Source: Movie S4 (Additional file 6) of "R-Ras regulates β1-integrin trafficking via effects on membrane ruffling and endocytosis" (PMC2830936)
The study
The authors express GFP-tagged forms of R-Ras (wild type, constitutively active 38V, dominant negative 41A) in Cos-7 cells, film them live by epifluorescence, and ask where R-Ras is located and how it relates to membrane behaviour and to β1-integrin.

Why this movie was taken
It is a drug test. Green is GFP-R-Ras; there is no second marker. The caption says the construct is the dominant negative 41A form; the main text, citing this movie, says only GFP-R-Ras. About half way through, 30 mM 2,3-butanedione monoxime (BDM), used to inhibit actin-myosin, is added to the cells. Single panel, no printed clock or scale bar. The caption gives one image per minute for 26 min, played at 3 frames/s; the file has 32 frames, so the exact timing and the frame of drug addition are unsure.

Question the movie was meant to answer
How do the distribution and movement of GFP-R-Ras inside the cell compare before and after BDM is added?

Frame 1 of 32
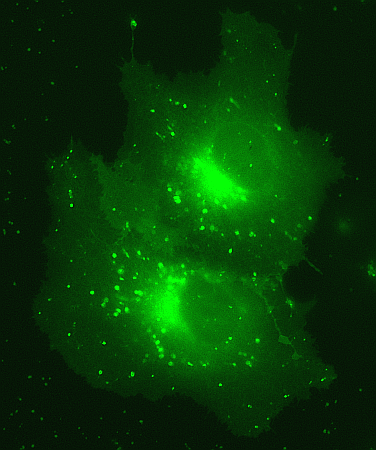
Two neighbouring Cos-7 cells are distributing GFP-R-Ras between their surface and internal membranes, and this frame is the baseline before BDM. R-Ras is a small GTPase held on membranes by lipid modification of its tail, and in other work Ras-family proteins reach the plasma membrane through the Golgi and cycle through endosomes. Here each cell concentrates the reporter in a compact mass against one side of its dimmer, oval nucleus, probably the Golgi and pericentriolar recycling compartment, though no second marker confirms this. Round vesicles, some large, cluster around that mass, and smaller ones reach the periphery; they are probably endosomes. The fainter signal across both cells fits plasma membrane plus any cytosolic protein, and it extends into the spiky margins and thin processes, possibly retraction fibres. Similar specks lie on the bare substrate, so not every dot over a cell need be an endosome.

Both cells are well spread and look healthy. If the construct is 41A, the signal reports where inactive-type R-Ras sits, not where R-Ras signals. Vesicles usually travel long distances on microtubules, while actin and myosin drive edge movement and short-range transport. BDM, a rather unspecific inhibitor, will test how far R-Ras traffic depends on actomyosin; one frame cannot show movement.

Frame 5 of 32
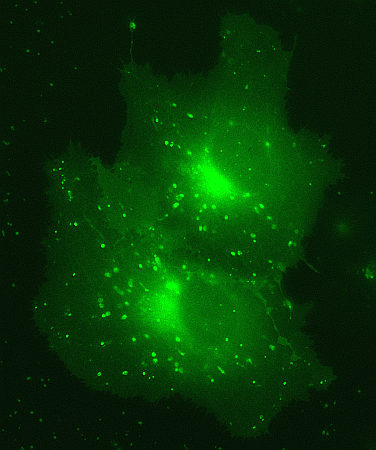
Before any expected drug effect, both cells are actively moving GFP-R-Ras vesicles through the cytoplasm while their overall shape holds. The vesicles around each perinuclear mass regroup from one frame to the next, whereas most specks on the bare substrate stay put. That strengthens the view that many of the moving dots are intracellular carriers, probably endosomes. Some larger vesicles linger near the mass, so mobility is mixed; at about a minute per frame, most paths and speeds cannot be followed. Some signals are elongated, which could mean tubular carriers or movement during the exposure.

The perinuclear pool stays beside each nucleus but remodels: the upper cell's band becomes shorter and more compact, and the lower cell gathers a rounded bright focus at one end of a more diffuse mass. Membrane exchange with vesicles could do this, as could a small focus change. The spread margins barely move, so this vesicle traffic does not require large-scale edge movement. Whether it needs actomyosin remains untested.

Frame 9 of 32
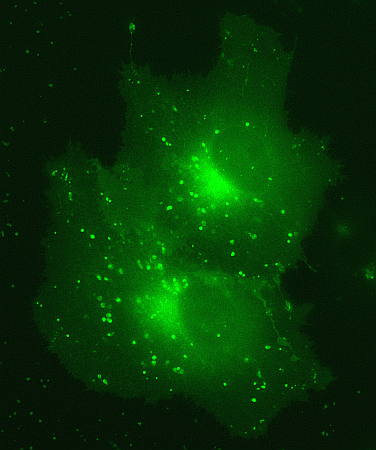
The lower cell is still trafficking GFP-R-Ras vesicles, and the bright focus at the end of its perinuclear pool resolves over these frames into a cluster of separate round vesicles beside the nucleus. I described that focus earlier as a rounded part of the mass, but it now looks more like crowded endosomes that spread apart or came into better focus; fission from one larger compartment is possible but not shown. Several larger vesicles have a brighter rim than centre, as expected if R-Ras sits on the limiting membrane of an enlarged endosome.

Mobility stays mixed. A small group of large vesicles on the nucleus-free side of the pool holds together with only short shifts, while others change place each frame, and some near the cell-cell border are briefly elongated, probably moving or tubular carriers. The margins and thin processes hold. Nothing suggests BDM is acting yet, so this extends the baseline.

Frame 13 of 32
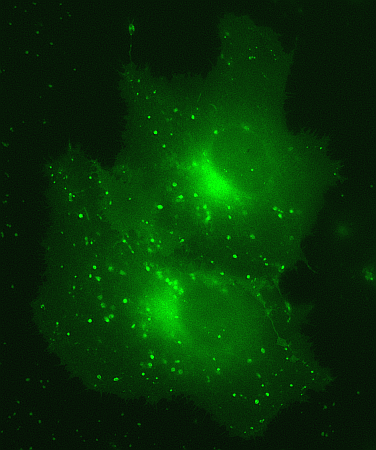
The lower cell keeps sorting GFP-R-Ras through its perinuclear compartment, now apparently using tubules as well as round vesicles. A thin, straight process points outward from the pool in frame 12 and is gone a frame later, while shorter thin elements appear farther out in frame 13. These are probably transient tubular carriers; in other cells, recycling endosomes extend such tubules along microtubules. A fast vesicle smeared during the exposure, or a surface fold, could look similar.

The crowded vesicles beside the nucleus line up into a slanting row along the edge of the pool, perhaps following a shared track. In the slow group of large vesicles, one separates from its neighbours and then stays nearly in place. In the upper cell, vesicles below the pool gather into a small chain.

Traffic is already less vigorous than at the start: about half of the brightest vesicles now stay in place from one frame to the next, against about a quarter in the first frames. This slow decline, possibly from light exposure or cooling, is gradual and precedes any sign of BDM. Both pools and the cell margins hold.

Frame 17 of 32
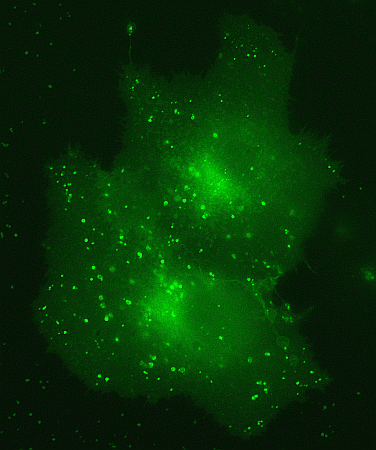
Both cells change abruptly between frames 16 and 17, almost certainly because BDM has just been added: the medium brightens evenly around the cells for frame 16 alone, as an addition to the dish or stray light would cause. Until then they kept moving GFP-R-Ras, and the lower cell's slanting row beside the nucleus gathered into a compact cluster.

In a single step the perinuclear pools become dimmer and grainier, the nuclear outlines blur, and small peripheral vesicles stand out. A focal shift is an obvious suspect, but specks on the bare substrate stay as sharp as before. The cell bodies are therefore probably changing height or shape, which would move the pool and nucleus relative to the focal plane without R-Ras having to leave the pool.

Surface changes fit this. The bulb at the upper cell's tip and the swellings along the process beside the lower cell become rounder, ring-like bodies, the upper cell's tall lobe starts to edge outward, and the lower cell's outer lobe brightens slightly. Reduced actomyosin tension could release the membrane in these ways; osmotic change is another possibility. Whether the vesicles have slowed needs later frames.

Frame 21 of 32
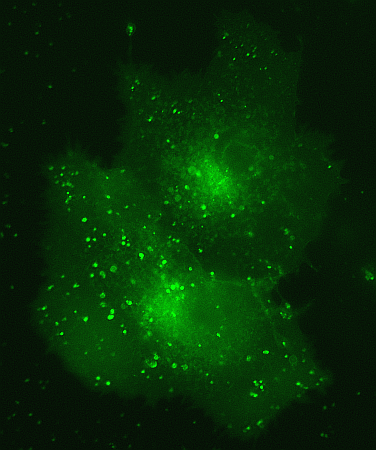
Both cells have largely stopped moving GFP-R-Ras vesicles, within about three frames of the abrupt change. The arrest starts at once: most vesicles can already be followed from frame 17 to 18, and by frame 21 about nine in ten stay in place, with typical steps at most a quarter of those before. A few still jostle. In fibroblasts, blocking myosin II with blebbistatin cut vesicle diffusivity several-fold (PMC6125338), but BDM also inhibits mitochondrial respiration in heart cells (PMC4760411), so actomyosin need not be the only target.

The cells also change shape. The lower cell's outer lobe roughly doubles its diffuse signal while its margin barely advances, so the lobe is probably ballooning upward as cortical tension falls, with vesicles still fixed beneath; its far corner fills in too. The upper cell's tall lobe does the opposite, spreading outward toward a thin process while its signal falls, as a thinning sheet would.

The upper nucleus regains a thin rim, but around an outline only about half as wide as before. Substrate specks stay sharp through frame 20, so the nucleus has probably rounded up or lifted. R-Ras stays concentrated in both perinuclear pools.

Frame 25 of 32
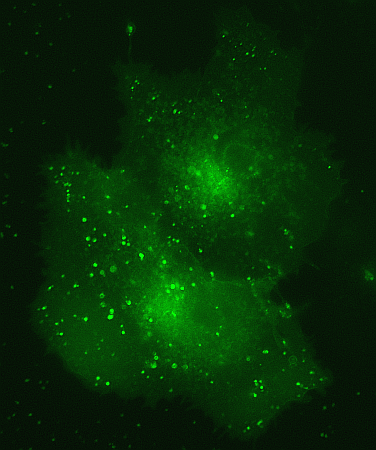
Both cells now keep GFP-R-Ras vesicles almost stationary: the remaining jostling runs down until, by about frame 23, typical steps are close to those of specks fixed to the substrate. In the lower cell, pairs and small groups hold the same arrangement for four frames. A few small vesicles near its outer corner settle into a short row by about frame 23 and then stay there. Spacing this coarse could still hide brief excursions that return.

R-Ras remains concentrated beside both nuclei and on rimmed vesicles, so its location does not depend on continued visible vesicle movement. The slow dimming of the pools over these frames is gradual, as bleaching would be, and does not show R-Ras leaving.

The shape changes also level off. The lower cell's outer lobe stays swollen at about twice its earlier diffuse signal, with a smoother margin beneath the few remaining spikes. The upper cell's lobe reaches the neighbouring thin process, which fades as a separate line, and its outward spread nearly stops. Both cells thus appear to approach a new, relaxed shape at about the time their vesicles stop, consistent with one loss of cortical and cytoplasmic tension, though osmotic swelling or an energy deficit could contribute.

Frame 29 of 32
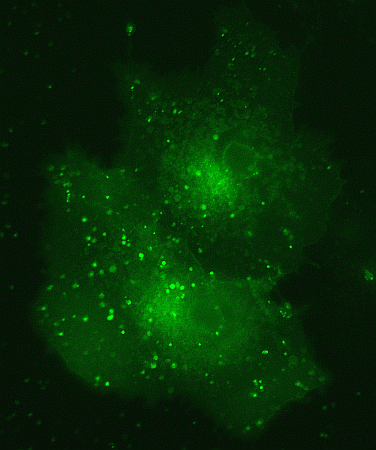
Both cells keep their GFP-R-Ras vesicles arrested: the clusters beside the lower pool and the pairs on its nucleus-free side hold the same arrangement through all five frames. The vesicles recover no directed movement, so the BDM effect persists as long as we have watched.

The apparent change in the last step is mostly focus moving up into the cells. Substrate specks, peripheral vesicles and margin spikes blur together while the upper nucleus's rim sharpens, and a few extra vesicles beside the lower pool are probably ones lying higher up. The rim suggests some R-Ras on the nuclear envelope or adjoining ER, where Ras-family proteins are processed in other work; it need not be newly recruited.

The higher focal plane does not bring back the wide nuclear outline seen before BDM. The upper nucleus is still only about half as wide, which supports real rounding or lifting of the nucleus rather than a slice through its base. The lower cell's outer lobe remains swollen, with a smooth, bright line along its margin, as a rounded-up edge would give. Both pools stay beside their nuclei, again separating R-Ras location from vesicle movement, and neither cell collapses.

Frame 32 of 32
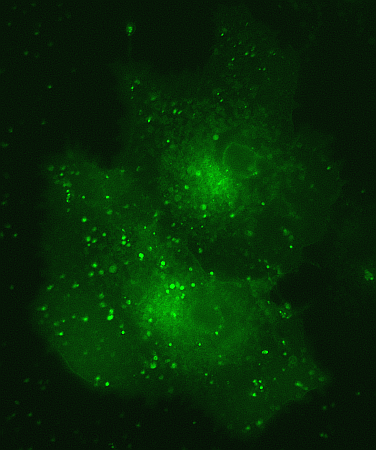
Both cells end the movie with their GFP-R-Ras vesicles still arrested. The cluster beside the lower pool, the pairs on its nucleus-free side and the upper cell's peripheral vesicles keep the same spacing throughout, with no directed movement returning. One faint vesicle in the lower cluster disappears and then returns in place, while focus dips toward the substrate and back. This supports my earlier reading that the extra vesicles lay higher in the cell.

Local jostling stays as low as it has been for several frames, so the vesicles are probably tethered or held in a less stirred, perhaps stiffer cytoplasm as well as lacking transport. In fibroblasts, myosin II inhibition alone strongly reduces small-scale vesicle motion (PMC6125338), and energy depletion can also suppress it.

The altered shapes persist too: narrow nuclear outlines, the lower cell's swollen outer lobe and the upper cell's thin, spread lobe show no reversal. BDM therefore appears to stop vesicle movement and relax cell shape while leaving R-Ras on rimmed vesicles, in the perinuclear pools and across the spread cells. This fits a need for actomyosin, but without washout or a more specific inhibitor, the movie cannot exclude BDM's other effects.

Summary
Two spread Cos-7 cells hold GFP-R-Ras on their surface, on vesicles that are probably endosomes, and in a pool beside each nucleus that is probably Golgi plus recycling compartment. In frames 1-16 (about the first 13-16 min, timing uncertain), the vesicles regroup every frame, some briefly elongate, and the pools remodel while the margins hold. Traffic declines gently over this time: the share of bright vesicles that stay in place between frames rises from about a quarter to a half.

BDM is probably added around frame 16, when the medium brightens for one frame. From frame 17 both cells change together. Vesicles stop within about three frames; by frame 21 about nine in ten stay in place, and from about frame 23 their motion is close to that of specks on the substrate. R-Ras stays on vesicles and beside the nuclei.

Cell shape changes over the same few minutes. The lower cell's outer lobe swells, doubling its diffuse signal; the upper cell's tall lobe spreads outward and dims; swellings on thin processes become ring-like; and the upper nucleus's outline falls to about half its width. Substrate specks stay sharp through frame 20, so a focal shift is not the main cause. Focus does move up at frame 29.

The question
The movie answers this partly. For movement the answer is clear: vesicles regroup through frame 16, stop within about three frames of the change, and do not recover by frame 32. The gradual earlier slowing is small beside that step.

For distribution, R-Ras occupies the same broad places before and after BDM, but the pools look dimmer and grainier and the diffuse signal shifts within the cells. The upper cell loses about 30% of its total signal between frames 16 and 21 while the lower cell loses almost none, so bleaching alone does not explain it. Change in cell height is a likely cause; loss or redistribution of R-Ras cannot be excluded.

The arrest fits a need for actomyosin, as myosin II inhibition strongly reduces vesicle motion in fibroblasts (PMC6125338). However, BDM is unspecific; in heart cells it also inhibits mitochondrial respiration (PMC4760411). The movie has no vehicle control, washout or second marker, and the caption and text leave the construct's identity uncertain.

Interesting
1. Both nuclei show narrower outlines after BDM, the upper one about half as wide by frames 18-20. The change appears while the substrate is still in focus and remains when focus moves up at frame 29, so the nuclei have probably rounded or lifted. In fibroblasts, losing perinuclear actin cables and tension raises nuclear height (PMC5974301). Confidence: moderate for the shape change, low for the cause. Test: confocal stacks with a DNA dye, using blebbistatin as well as BDM.

2. The two cells deform in opposite ways from frame 17: the lower cell's outer lobe swells in place while the upper cell's lobe thins and spreads, levelling off by about frame 24. Lower cortical tension could explain both, letting cytoplasm collect under one weak region and another lamella flatten, but osmotic change could produce the swelling. Confidence: high for the changes, low for the cause. Test: an osmolarity-matched control, with a cytosolic volume marker and measurement of membrane tension.

3. Directed movement and local jostling fade together, within about six frames of frame 17. This suggests loss of active stirring or of energy supply beyond loss of one transport motor. Confidence: high for the arrest, low for the mechanism. Test: fast tracking of vesicles and inert particles, with microtubule and ATP measurements, and washout.

